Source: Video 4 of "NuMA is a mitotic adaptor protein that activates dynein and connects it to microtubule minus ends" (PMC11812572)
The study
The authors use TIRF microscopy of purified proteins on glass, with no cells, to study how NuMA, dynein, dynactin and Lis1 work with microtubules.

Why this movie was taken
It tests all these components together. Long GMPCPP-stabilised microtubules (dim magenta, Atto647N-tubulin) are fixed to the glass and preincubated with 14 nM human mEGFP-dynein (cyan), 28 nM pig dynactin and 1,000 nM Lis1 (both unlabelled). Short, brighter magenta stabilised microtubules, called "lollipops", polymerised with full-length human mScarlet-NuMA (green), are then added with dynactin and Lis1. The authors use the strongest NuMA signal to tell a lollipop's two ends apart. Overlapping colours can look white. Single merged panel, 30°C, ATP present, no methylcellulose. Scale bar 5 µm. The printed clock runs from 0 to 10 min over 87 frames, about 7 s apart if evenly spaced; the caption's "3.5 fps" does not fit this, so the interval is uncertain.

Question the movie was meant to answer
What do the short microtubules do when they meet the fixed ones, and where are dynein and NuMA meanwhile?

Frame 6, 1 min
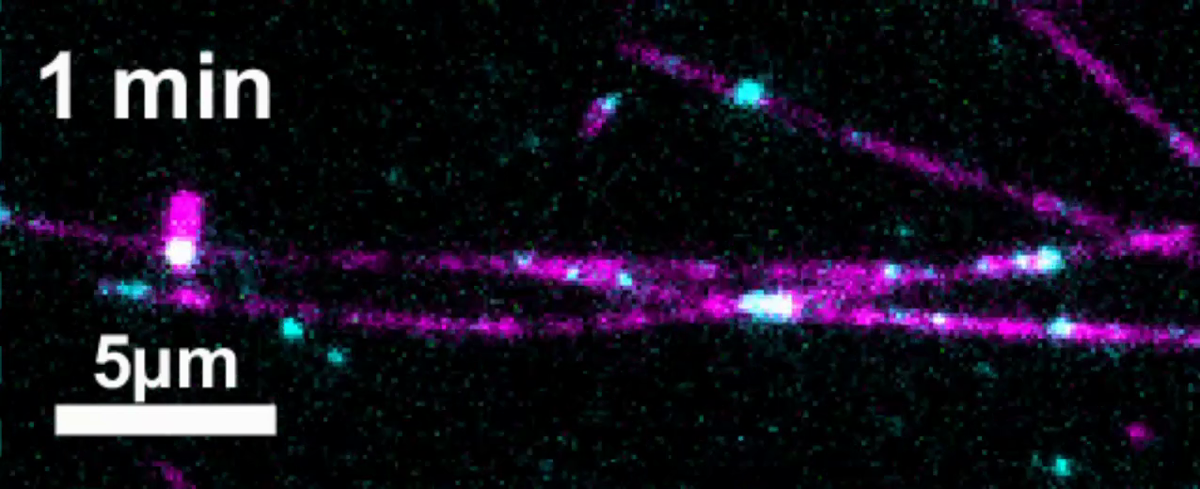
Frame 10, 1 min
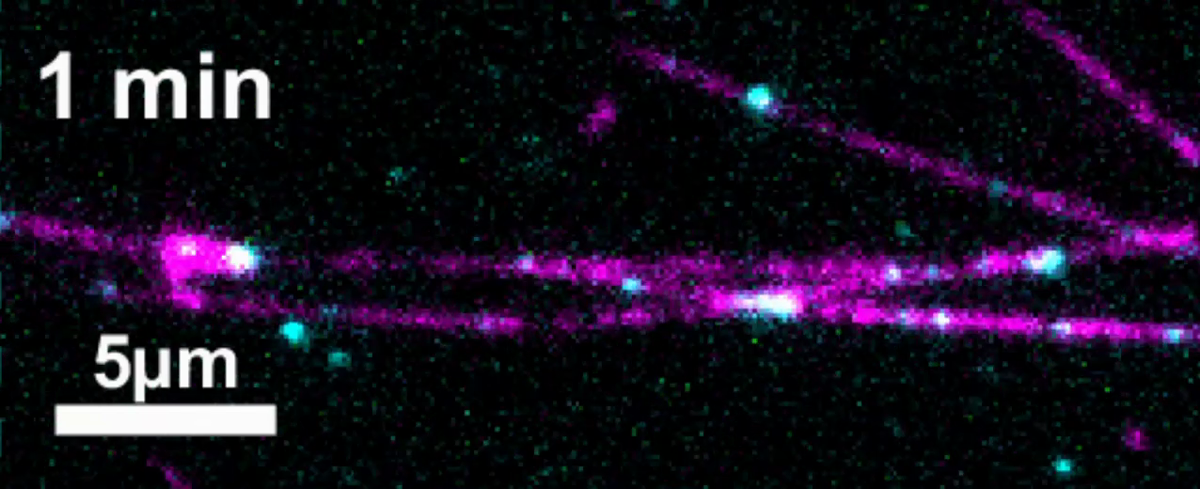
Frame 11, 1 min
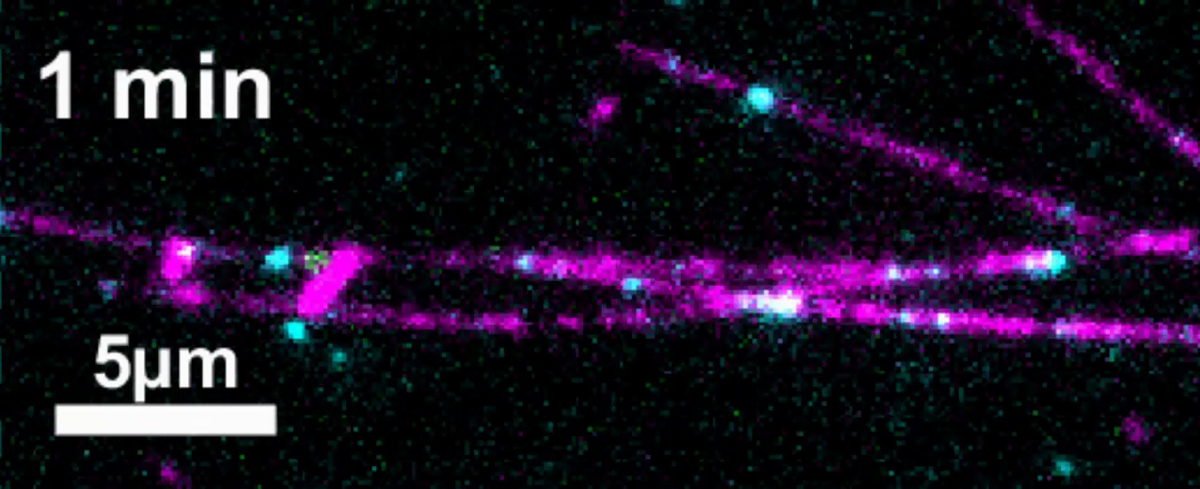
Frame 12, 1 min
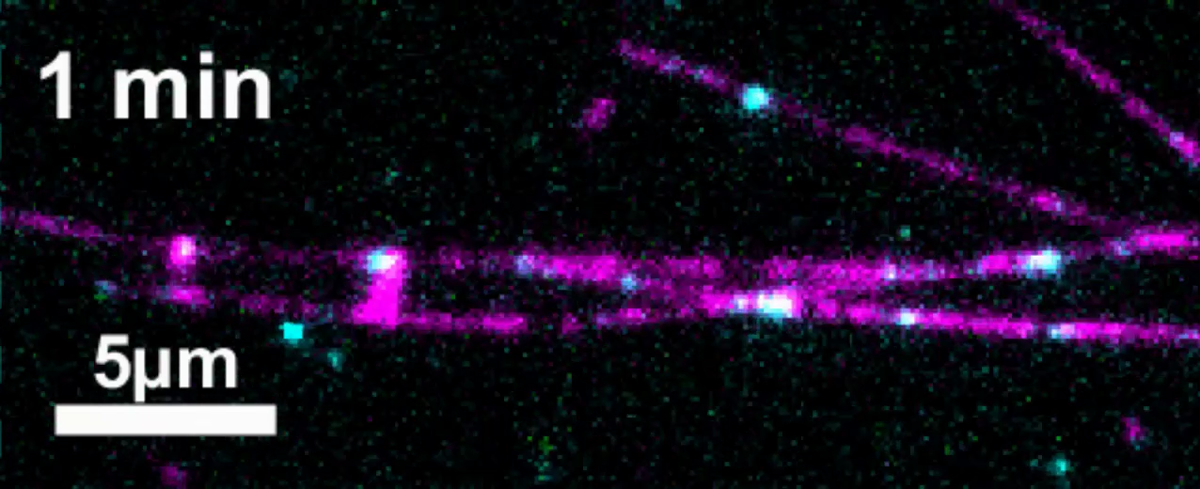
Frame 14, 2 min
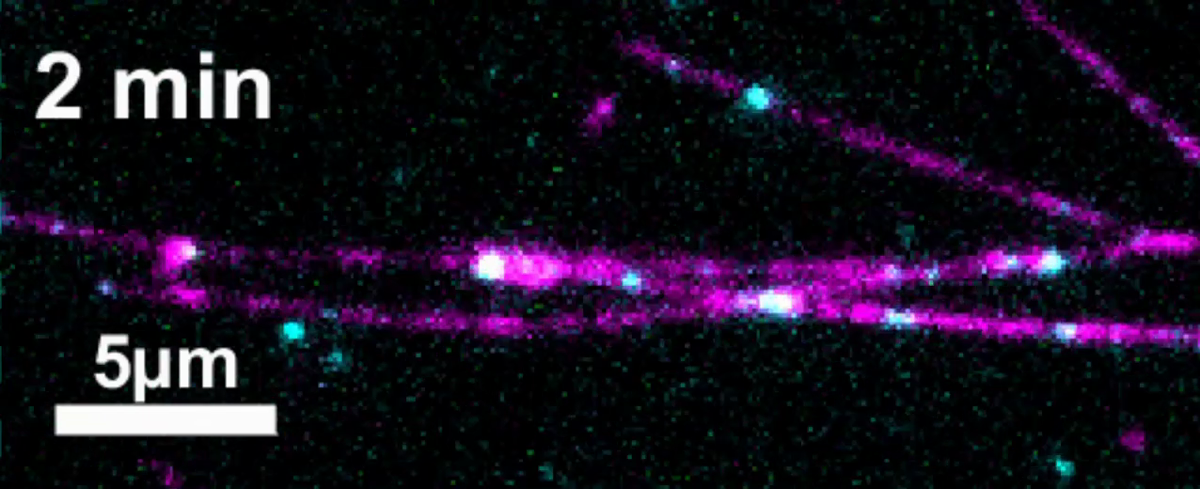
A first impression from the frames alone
The two lollipops may have been one NuMA-linked pair that dynein pulled apart. Seen: the second short microtubule, with its pale spot, becomes visible just where the first lollipop's cap had been anchored for the first minute, and only as that cap pulls away. No approach from solution is seen. The first lollipop creeps while the two are together and accelerates once they part. Established: NuMA can self-associate and bundle microtubules. Inference: two microtubules may have been joined at their NuMA ends, with the one poorer in active dynein left as an anchor. That would explain both the slow creep and the sudden release. My notes took the second as a new landing, but this coincidence of place and time is worth testing. NuMA left on the track that caught a new microtubule is another possibility.

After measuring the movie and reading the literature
Second microtubule probably landed where the first left
In one event, a second short microtubule appears where the first had been held, but the first is about as bright just after they part as before, so a fresh landing fits better than a joined pair being pulled apart.

The test that would settle this, unclipped tubulin and NuMA channels, cannot be run on this movie. The proxies mostly count against a joined pair, and there is only one event.

The coincidence is real. In frames 1-7 one short microtubule swings about its NuMA-dynein cap, which creeps about 0.5 µm. In frame 8 a weaker spot is left behind; from frame 9 a shorter microtubule hangs from it. The spot lies within about 0.16 µm of the cap's frame-7 position. No approach is visible, but other short microtubules here appear or vanish within one frame.

If the two were one pair, the first should lose tubulin signal on parting. Its sum averages 647 thousand in frames 4-7 and is 630 and 615 in frames 11-12, alone; the second carries 204-314, and the merged blob rises to 786-846. Adding real images of the second to the first, clipped, gives at least 734; 6 of 7 early frames fall below that, and frame 2 equals it.

Some results went the other way. A stricter threshold gives 589-619 in frames 4-7 but 548 in frame 12, and 479 in frame 25. The frame-25 dimming runs along the whole arm and comes after parting, so it is not the partner leaving. Frame 6 has as much tubulin signal below the cap as the second lollipop in its faintest early frames. A tail of tubulin behind the cap grows over frames 1-7, and caps widen in frames 5 and 7. However, the first lollipop alone and slow, in frames 14-24, shows similar tails in most frames and wider caps, although on a brighter background.

Speed does not require a partner. The first goes from about 12 to 58 to 200 nm/s, starting between frames 7 and 8, but slows again in frames 16-24 without one. The authors offer immobile dynein or NuMA crosslinks.

The source paper prints this event: Figure 8C marks both lollipops and 8D shows the traces forking. The passages read treat them as landed separately and do not mention the fork. Figure S5 shows no such parting. In the nearest outside study opened, wild-type full-length NuMA did not bundle free microtubules.

Seen: place, time and roughly constant brightness across the parting. Inferred: a landing, about 70%, perhaps helped by NuMA or dynein at the site, which is untested. A NuMA-linked pair stays at about 17%.

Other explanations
1. NuMA-linked pair pulled apart, about 17%. For: place and time; NuMA kymograph fork; NuMA can self-assemble; points listed against the best explanation. Two hints fell to a control: the tubulin tail behind the cap (12-24 px in frames 1-7) is 17-24 px in 9 of 11 frames when the first lollipop is alone and slow (frames 14-24; 18-24 in eight, 17 in two, 6 in frame 15), and the wide caps of frames 5 and 7 (37-38 px) are matched by 41-45 px in frames 15-16. That control lies on the brighter track overlap, so it is imperfect. Against: no comparable tubulin loss right after parting, no second arm, slow phases without a partner.
2. NuMA or dynein left by the first cap caught a passing lollipop: a version of the best explanation, untested. Cap NuMA cannot be measured because dynein contaminates G+R-B where blue clips.
3. The first lollipop broke, under 3%: length 1.77-1.88 µm in frames 1-7, 1.88-1.98 µm in frames 11-12.
4. Display or splice artefact, under 3%: no jump at frames 7-10; both objects appear in separate channel panels of Fig. 8C.

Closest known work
Nearest: PMC11812572 (source, opened): the same two lollipops, printed and treated as separate transport events. Left as new: only the unremarked coincidence of site and time, in one event, cause untested.
PMC11623564 (opened): phosphomimetic full-length NuMA with dynein/dynactin gathers minus ends into asters; wild-type full-length NuMA did not bundle free microtubules. Same parts, but gathering, not parting; mildly against spontaneous pairs.
PMC3762337 (opened): dynein dimers crosslink and slide antiparallel microtubules; no NuMA, no end-to-end link.
PMC8660824 (abstract in search only): NuMA phase separation.

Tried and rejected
Separating NuMA from dynein by G+R-B: invalid where blue clips. Body width: clipped, no clear difference. Tubulin tail and cap width: matched by the first lollipop alone and slow. First integration window cut the body top; redone in a check. First-lollipop sums after frame 13: background depends on the track bundle; values fall, but after parting. A failed script gave no result.

